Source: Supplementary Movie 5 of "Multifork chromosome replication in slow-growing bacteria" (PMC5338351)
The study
The authors follow single cells of the slow-growing bacterium Mycobacterium smegmatis by time-lapse fluorescence microscopy in a microfluidic plate, to learn how rounds of chromosome replication are timed relative to each other and to cell division.

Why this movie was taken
It follows the replisome (the DNA-copying machinery) and the chromosomal origin (oriC) together in living cells. A replisome focus is visible only while the complex is assembled; ParB, which binds near oriC, stays as foci throughout the cell cycle. Two such strains were filmed: alpha-EYFP with ParB-mCherry, and DnaN-mCherry with ParB-mNeon. The caption does not say which is shown. The colours suggest red/magenta = ParB (oriC) and green/cyan = replisome, most likely the alpha-EYFP/ParB-mCherry strain, but this is inferred. Blue is probably the transmitted-light image. Single panel; printed clock 0 to 290 min, 30 frames, about 10 min apart. Scale bar 5 µm.

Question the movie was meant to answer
As cells grow and divide, when and where do replisome foci appear and disappear, and how do the number and position of origin foci change in each cell?

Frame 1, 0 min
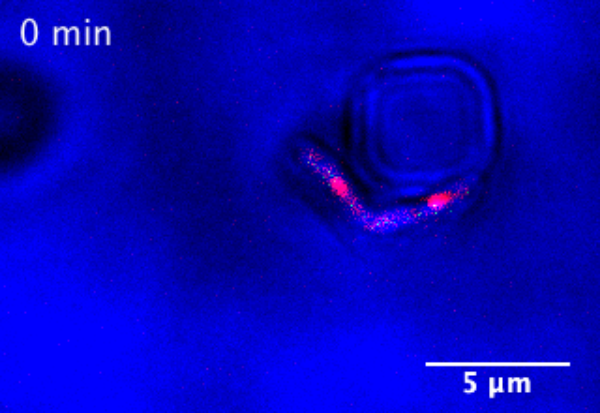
Mycobacterium smegmatis grows as a rod that elongates from its poles and copies one circular chromosome. Replication starts at oriC, where the replisome assembles, including the polymerase and its sliding clamp DnaN. It ends when the forks meet at the terminus and the complex comes apart. ParB binds parS sites near oriC and, with ParA, moves the copied origins apart, so a ParB focus marks an origin, or sisters too close to resolve. A replisome focus marks ongoing DNA synthesis. Following both shows when each cell starts and finishes a round of replication relative to division, and where the origins go.

Here the bacteria form a V pressed against a pillar of the device, with arms of about 3.5 µm, roughly newborn length. They are probably two sisters that have just divided: in mycobacteria, daughters often snap into a V while still touching at their new poles. A single cell bent around the pillar, with two separated origins, is not excluded. Each arm holds one compact ParB focus, near the middle in one and farther toward the outer pole in the other. The replisome marker gives only scattered signal and no focus, so both chromosomes are probably between rounds, segregated but not yet being copied.

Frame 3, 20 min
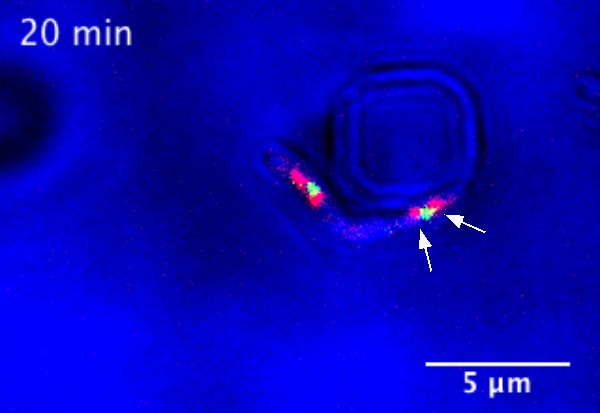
Both chromosomes have started a new round of replication, and their copied origins are already separating. By 10 min a replisome focus had assembled in each arm, overlapping its single ParB focus, as expected if the machinery loads at oriC. This supports the earlier reading that both chromosomes were between rounds at the start.

By 20 min each arm has two ParB foci about 1 µm apart, with the replisome between them; arrows mark the pair in one arm. The parS sites near oriC are probably copied soon after initiation, so ParA can start drawing the sister ParB complexes apart while most of the chromosome is still uncopied. The single replisome focus probably contains both forks, too close to resolve.

Both arms initiated within the same 10-min window, which fits sisters inheriting similar amounts of initiation factors such as DnaA. Two chromosomes sharing one cytoplasm could do the same, so the timing does not prove that division is complete.

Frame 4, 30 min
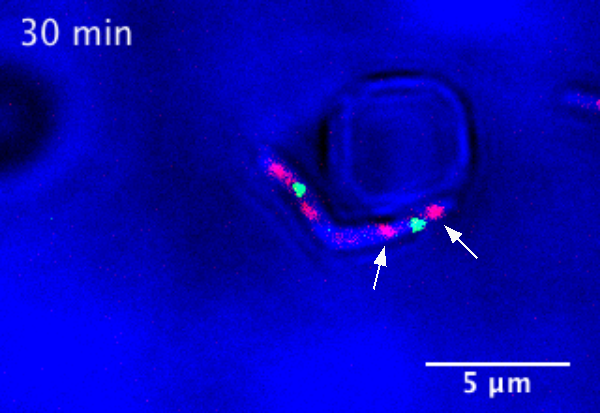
Both cells (or chromosome territories) are still replicating while they move their copied origins apart. In each arm the two ParB foci have gone from roughly 0.9 to 1.8 µm apart in 10 min, while arm length has barely changed. Growth alone therefore cannot have carried them, which fits active pulling by ParA.

The separation looks uneven. Relative to the pillar, one sister origin in each arm accounts for most of the movement: toward the outer pole in one arm, and toward the bend in the other, where the pair began close to the outer pole. Slight sliding of the cells could contribute.

The single replisome focus now stands clear of both ParB foci, left between them as the origins depart. The forks have probably copied well past oriC and remain close together. Each focus also looks more compact, though sharper focus could explain that. The arms remain in step, still without showing whether division is complete.

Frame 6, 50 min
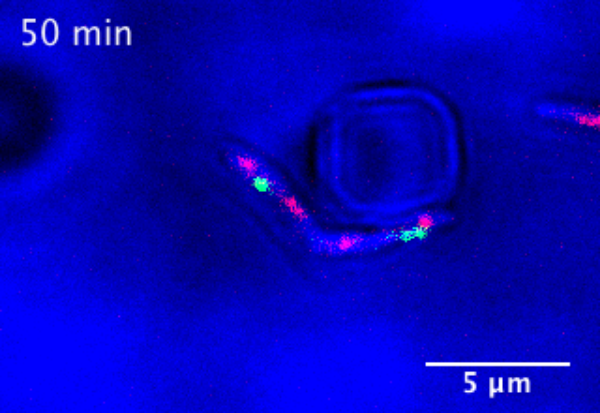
Both chromosomes are still being copied, but the arms no longer separate their origins in step. In the arm that previously carried arrows, the sister ParB foci move from about 1.8 to 2.9 µm apart. Almost all of that comes from the inner origin travelling toward the bend, while its sister holds position near the outer pole. This supports one-sided transport, probably by ParA. In the other arm the spacing pauses, then reaches only about 2.1 µm. That pair shifts outward together as the arm appears to lengthen, so growth or sliding could account for part of the change.

The replisomes stay nearer the outer origins instead of following the inner ones, so newly copied DNA probably stretches increasingly far inward from the forks. In the faster arm the replisome signal spreads into two lobes by 50 min, perhaps as the two forks drift apart. The other broadens at 40 min and is compact again at 50, which fits forks that part and rejoin, although focus could contribute. In other work, replisomes of this species often split and merge within one round (PMC6761567). Neither replisome has disassembled, so neither round has finished.

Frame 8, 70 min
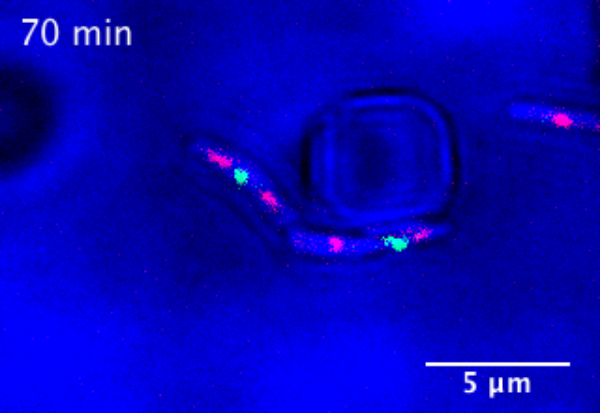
The V is now clearly two cells: the inner poles no longer line up at the bend, and one cell's end stands offset beside its sister. This favours the newly divided sisters proposed at the start over one bent cell. The movie shows the walls parting, but the cytoplasms probably separated earlier.

Origin transport has slowed in both cells. The sister ParB foci stay about 2.1 to 2.4 µm apart in the cell with the free outer pole, and near 2.9 µm, with a brief dip, in the cell beside the pillar. The origins have probably come close to positions where ParA no longer moves them far apart. The first cell shifts outward with all its foci, so its sister's elongation or sliding is probably pushing it.

DNA synthesis continues in both. Beside the pillar, one replisome lobe overlaps the outer origin at 60 min, then the signal gathers into a mostly single focus by 70 min. The forks probably came close together again, while the same round went on.

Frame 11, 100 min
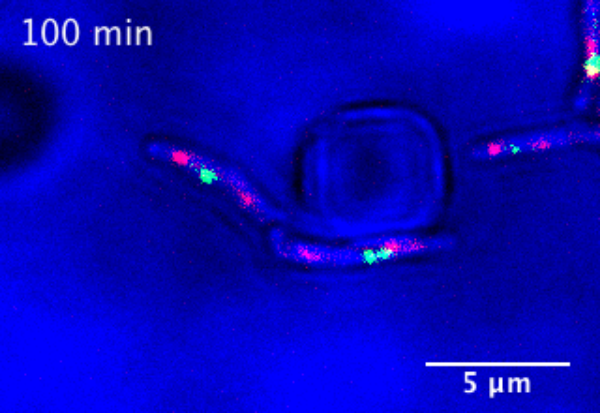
The two sisters keep copying their chromosomes while they lengthen, and a neighbour to the right of the pillar starts a new round. The neighbour has one ParB focus and no replisome at 70 min. Weak replisome signal appears on that focus by 80 min, two ParB foci lie about 1.1 µm apart at 90, and by 100 they are about 1.7 µm apart with a faint replisome between them. This repeats the sisters' sequence of loading at oriC followed by origin separation, on a separate schedule.

Beside the pillar, the replisome shows two lobes again, about 0.5–0.7 µm apart from 80 to 100 min, so the forks, if these are the lobes, stay close but resolvable. The outer lobe sits against an origin whose ParB signal is stretched toward the pole, perhaps by motion or unresolved copies.

In the other sister, origin spacing rises to about 3 µm, then falls to 2.7, so the origins are still being moved. Its replisome weakens, then forms a strong focus again, so the round continues.

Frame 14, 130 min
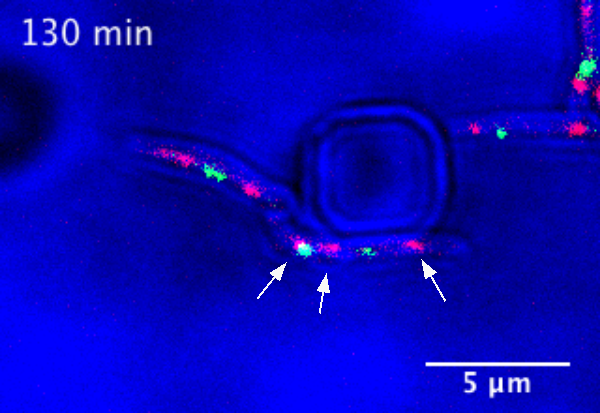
The cell beside the pillar has begun a second round of replication before dividing, and before finishing the first, so two generations of forks now run in one cell. Between 120 and 130 min a bright new replisome assembled at its inner origin, where ParB now forms two foci about 1.2 µm apart; with the outer origin, that makes the three arrowed foci. The old replisome, a single strong focus at 110 and 120 min, is dimmer at 130 but still assembled near mid-cell; dimming alone does not show that its forks are close to the terminus. Because it keeps its place, the new focus is unlikely to be the old machinery relocated. The outer origin has no replisome and is one compact focus again, so initiation here is not simultaneous and unresolved copies there at 100 min look unlikely. In other work, about 10–15% of these cells start a round before the previous one ends (PMC6761567).

The other sister continues its first round, with variable ParB smearing but no new replisome. In the neighbour, origins separate to about 3.6 µm while the replisome stays near the pillar-side origin, repeating the sisters' uneven transport.

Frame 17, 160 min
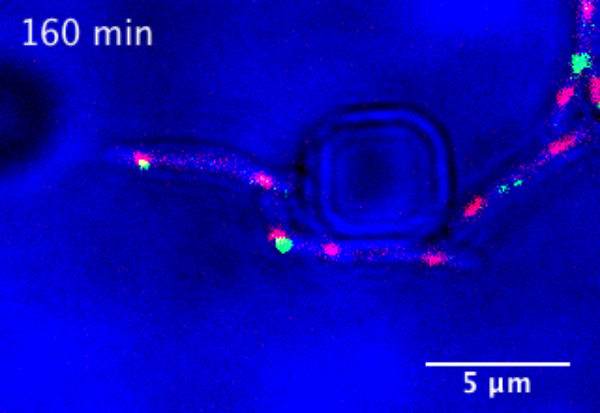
Both sisters appear to finish their first round of replication by 160 min, still with no visible division. Beside the pillar, the old replisome splits into two lobes at 140 min, one against the middle origin, persists through 150 min and is gone at 160. That puts the round at about 140–160 min, close to the 149 ± 9 min reported for cells carrying tagged alpha subunit, a tag that itself lengthens replication (PMC6761567). Only the replisome at the inner origin remains, with three ParB foci. The new round thus overlapped the old by about 20–40 min, and the outer origin still has not fired.

The other sister switches without visible overlap. Its mid-cell replisome is strong at 150 min; by 160 that site is empty and a focus sits on the outer origin, more than 2 µm away. Disassembly and fresh loading at oriC is likelier than relocation, though the 10-min gap hides the order. Its origins are now about 4.3 µm apart.

The neighbour continues its round; its replisome splits into two weak foci, probably separated forks.

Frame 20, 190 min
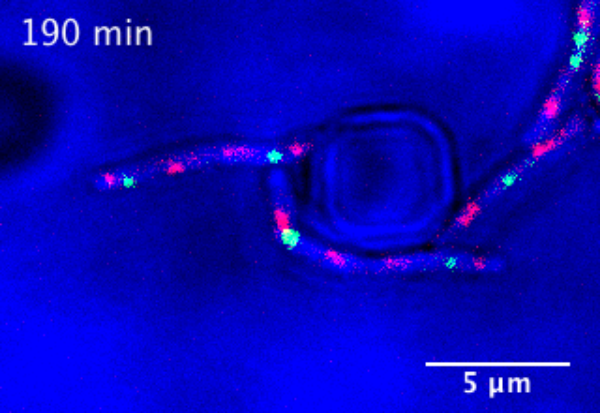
Each sister is now copying both of its chromosomes before dividing, and every origin present at 160 min has been duplicated. Beside the pillar, weak replisome signal appears at the late outer origin by 170 min. Its ParB foci are about 2.2 µm apart by 180 min and 3 µm by 190, with the replisome between them. This origin fired about 40 min after the cell's inner one (30–50 min, given the sampling). In the other sister, the inner origin had a replisome between two ParB foci by 170 min, no more than about 10–20 min behind the outer. Sibling chromosomes thus need not initiate together, and the first to show a replisome was inner in one cell, outer in the other.

Both cells reach four ParB foci and two replisomes. Each replisome stays nearer the poleward origin while its partner lies toward mid-cell, again fitting one-sided transport, probably by ParA. No division is visible; if they divide between the pairs, daughters would inherit chromosomes already being copied, unlike the first sisters.

The neighbour's replisome is one focus again, so its forks probably rejoined.

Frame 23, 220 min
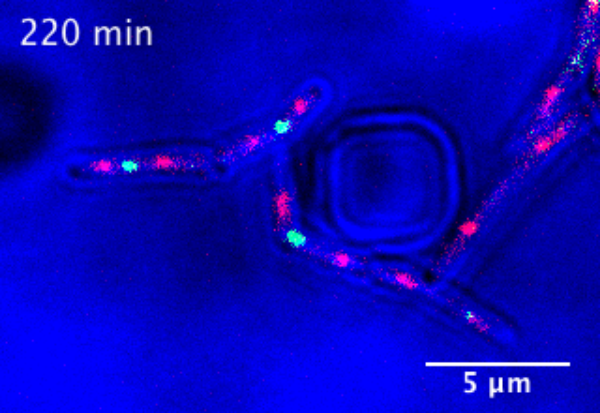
The sister with the free outer pole has divided in the middle of its second replication round. Straight at 200 min, with a faint cross-band near mid-cell, it bends sharply there by 210, and a notch marks the new poles by 220. The outer wall probably tears at the septum, as in mycobacterial V-snapping. As predicted, the split falls between the origin pairs, so each daughter inherits two ParB foci and a replisome running for about 50–60 min. The daughters are unequal, about 5 and 4 µm long. Each replisome now lies nearer the midpoint of its origins, so its earlier poleward bias has eased.

The pillar sister, which started its second round earlier, shows only a faint break between its origin pairs at 220 min, too weak to call a division. Its far end bends where the neighbour's pole touches it, so probably by pushing. The late replisome there is lost at 210 min and faint at 220, probably weak or defocused, since it is too young to have finished.

The neighbour's replisome, compact at 210 min, is gone at 220. After about 130–150 min, termination is likely. Its origins, about 4.1 µm apart, have not refired.

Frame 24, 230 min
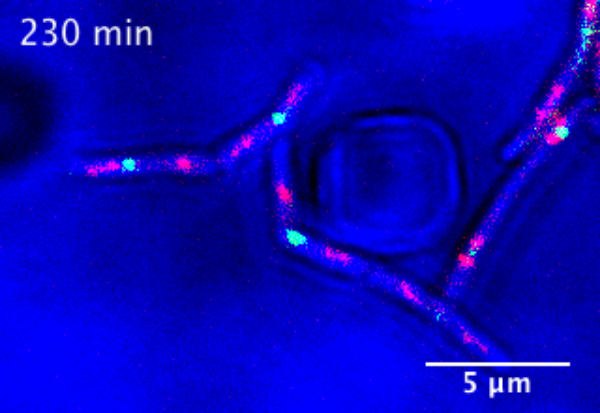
The neighbour has started copying both of its chromosomes within 10 min of losing its old replisome. At the pillar-side origin, ParB has become two foci about 0.7 µm apart with a small replisome between them, and a brighter replisome now sits against the far origin. Seeing no replisome at 220 min and two at the separated origins at 230 supports termination followed by fresh loading, with a gap of under 20 min. Both origins fired within one sampling interval, closer together than in the pillar sister, perhaps because initiator rose above threshold for both. Whether the far origin has split is unclear beside another cell's ParB.

The newly divided daughters keep replicating. In the one with the free outer pole, origins move from about 2.1 to 2.9 µm apart, mostly as the inner ParB focus shifts toward the new pole while the replisome stays put.

The pillar sister has now probably divided too, 10–20 min after its sister: a distinct cross-break lies between its two origin pairs, with the halves still aligned. In other work, confined *M. smegmatis* cells can separate straight instead of snapping into a V (PMC4999543), which suits a cell pressed against the pillar. Its late replisome is still faint but now midway between its two origins, so that round probably continues.

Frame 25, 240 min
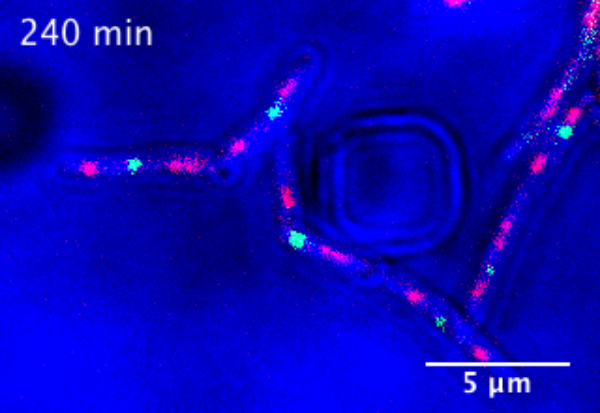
The neighbour is now clearly copying both of its chromosomes, because the uncertain far origin has split as well. There, two ParB foci lie about 2.1 µm apart with the replisome between them, and the pillar-side pair has gone from about 0.7 to 2.2 µm in 10 min. Each replisome sits nearer the poleward origin. The pillar-side end shifts outward with its replisome and outer origin, while the inner origin moves the opposite way, which growth or sliding cannot explain. This again fits one-sided transport, probably by ParA. Early separation here is faster than in the first sisters' first round.

The pillar sister's halves now slip past each other: the break between its two origin pairs, straight at 230 min, has offset ends, which supports a completed division. Its daughters inherit rounds at different stages, one started about 110–120 min ago and the other about 70–80, so they should finish copying at different times.

The earlier-divided daughters keep replicating, with origin pairs now about 3.3 and 2.5 µm apart, and their new poles are visibly offset.

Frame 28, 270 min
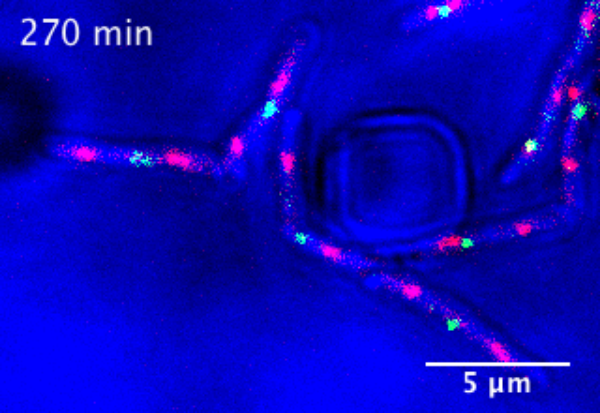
The neighbour has now divided by V-snapping. It is nearly straight at 250 min and sharply bent at mid-cell by 260, one half swinging toward the pillar, probably as the outer wall tears at the septum. The bend falls between its two origin pairs, so each half inherits two ParB foci and a replisome running for only about 30 min. The snap follows loss of the old replisome by roughly 40 min, close to the 50 min in the first sister to divide. In each new daughter the replisome stays nearer the poleward origin.

The pillar sister's daughters now have clearly offset ends, supporting division. In its older-round daughter, origins separate from about 2.6 to 3.5 µm and the replisome weakens at 270 min. After about 140–150 min that round may be near termination, but it is not finished.

A cell overlapping the neighbour gains a compact replisome at a ParB focus, and one at the field's edge shows a replisome between two close ParB foci. Both are probably starting rounds on their own schedules.

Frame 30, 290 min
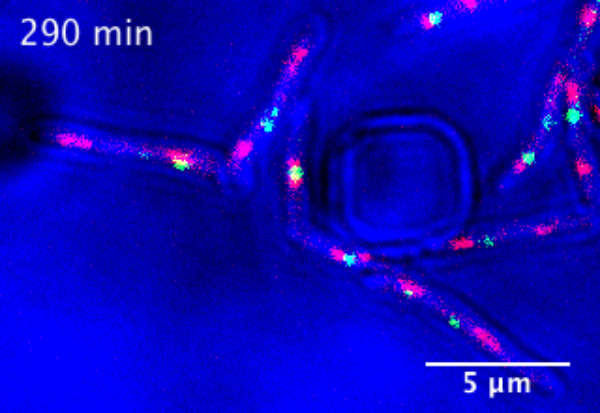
The older-round daughter of the pillar sister has finished its round and begun copying both chromosomes. Its weak mid-cell replisome, already fading, is gone by 280 min, about 140–160 min after that round began. At 280 a new replisome sits on the origin near the new pole, about 1.5 µm away, so fresh loading is likely. By 290 that origin has split into two ParB foci about 0.9 µm apart, and a second replisome lies within elongated ParB signal at the other origin, probably separating sisters.

The daughter with the free outer pole instead overlaps its rounds: a replisome appears on its new-pole-side origin at 280 while the old mid-cell one persists, faint by 290. Both daughters thus fired first near their newest pole.

The other daughters continue copying; in the free-pole cell's sister, origins move from about 2.6 to 3.6 µm apart. At the field's edge, origin separation roughly doubles, supporting a new round. Replication therefore restarts origin by origin, sometimes before the previous round ends.

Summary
*Mycobacterium smegmatis* assembles a replisome at oriC, separates the copied origins while the rest of the chromosome is still being copied, and disassembles the replisome at the end of the round. At 0 min two probable newborn sisters each had one ParB focus and no replisome. Both initiated by 10 min and showed two ParB foci by 20 min, 2.1–2.9 µm apart by 50. Their first rounds ended between 150 and 160 min, after about 140–160 min, close to the 149 ± 9 min reported for cells with tagged alpha subunit (PMC6761567).

The pillar sister had already begun a second round at 120–130 min, so its rounds overlapped. The other switched at 160 min without visible overlap. Each then copied both chromosomes and divided between its origin pairs, by V-snapping at 210–220 min in one and probably by a straight break at 220–230 in the other, so daughters inherited active replisomes. A neighbour copied from about 80 to 210–220 min, refired both origins by 230 and divided by 260. By 280–290 min, two daughters were starting further rounds, one overlapping its previous round.

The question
The movie answers this clearly for a few cells, partly overall. Replisomes appear on ParB foci (10, 80, 130, 160, 230, 280 min), then lie between separating origins, often nearer the poleward one until later in the round. Old replisomes vanish near mid-cell at 160 and 280 min, and at 220 in the neighbour. ParB foci go from one to two, then three or four before division (130, 190, 240 min), leaving two per daughter. New rounds start before division in the cells followed through it, either after the old replisome goes or, in the pillar sister, about 20–40 min earlier. Ten-minute sampling, weak foci, few cells and unlabelled septa limit exact order and division times. If this is the alpha-EYFP strain, its tag lengthens replication and shortens the gap between rounds (PMC6761567), so overlap may be commoner here than in untagged cells.

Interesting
1. Sibling origins in one cell fired separately, by about 40 min (30–50) in the pillar sister, but within about 10–20 min in the other sister and 10 in the neighbour. Local initiator supply or origin accessibility may differ. Confidence is high for the longest delay, low for the cause. Test with faster imaging of many cells while varying DnaA levels.

2. One sister origin does most of the moving while the replisome stays nearer the poleward origin (30–50, 190, 240 min). This could reflect polar tethering of one origin plus ParA-driven transport of the other; in other work one ParB focus moves toward ParA concentrated at the new pole (PMC6007833). Confidence is moderate, since cells slide and grow. Test by tracking origins against marked poles in *parA* and *wag31* mutants.

3. Replisomes sometimes show two lobes that rejoin (50–70 and 80–110 min in the pillar sister; 160–190 in the neighbour), as reported before in this species (PMC6761567). Sister forks may move independently yet stay loosely together. Confidence is moderate because focus varies. Test with fast 3D imaging and labelled loci on both chromosome arms.

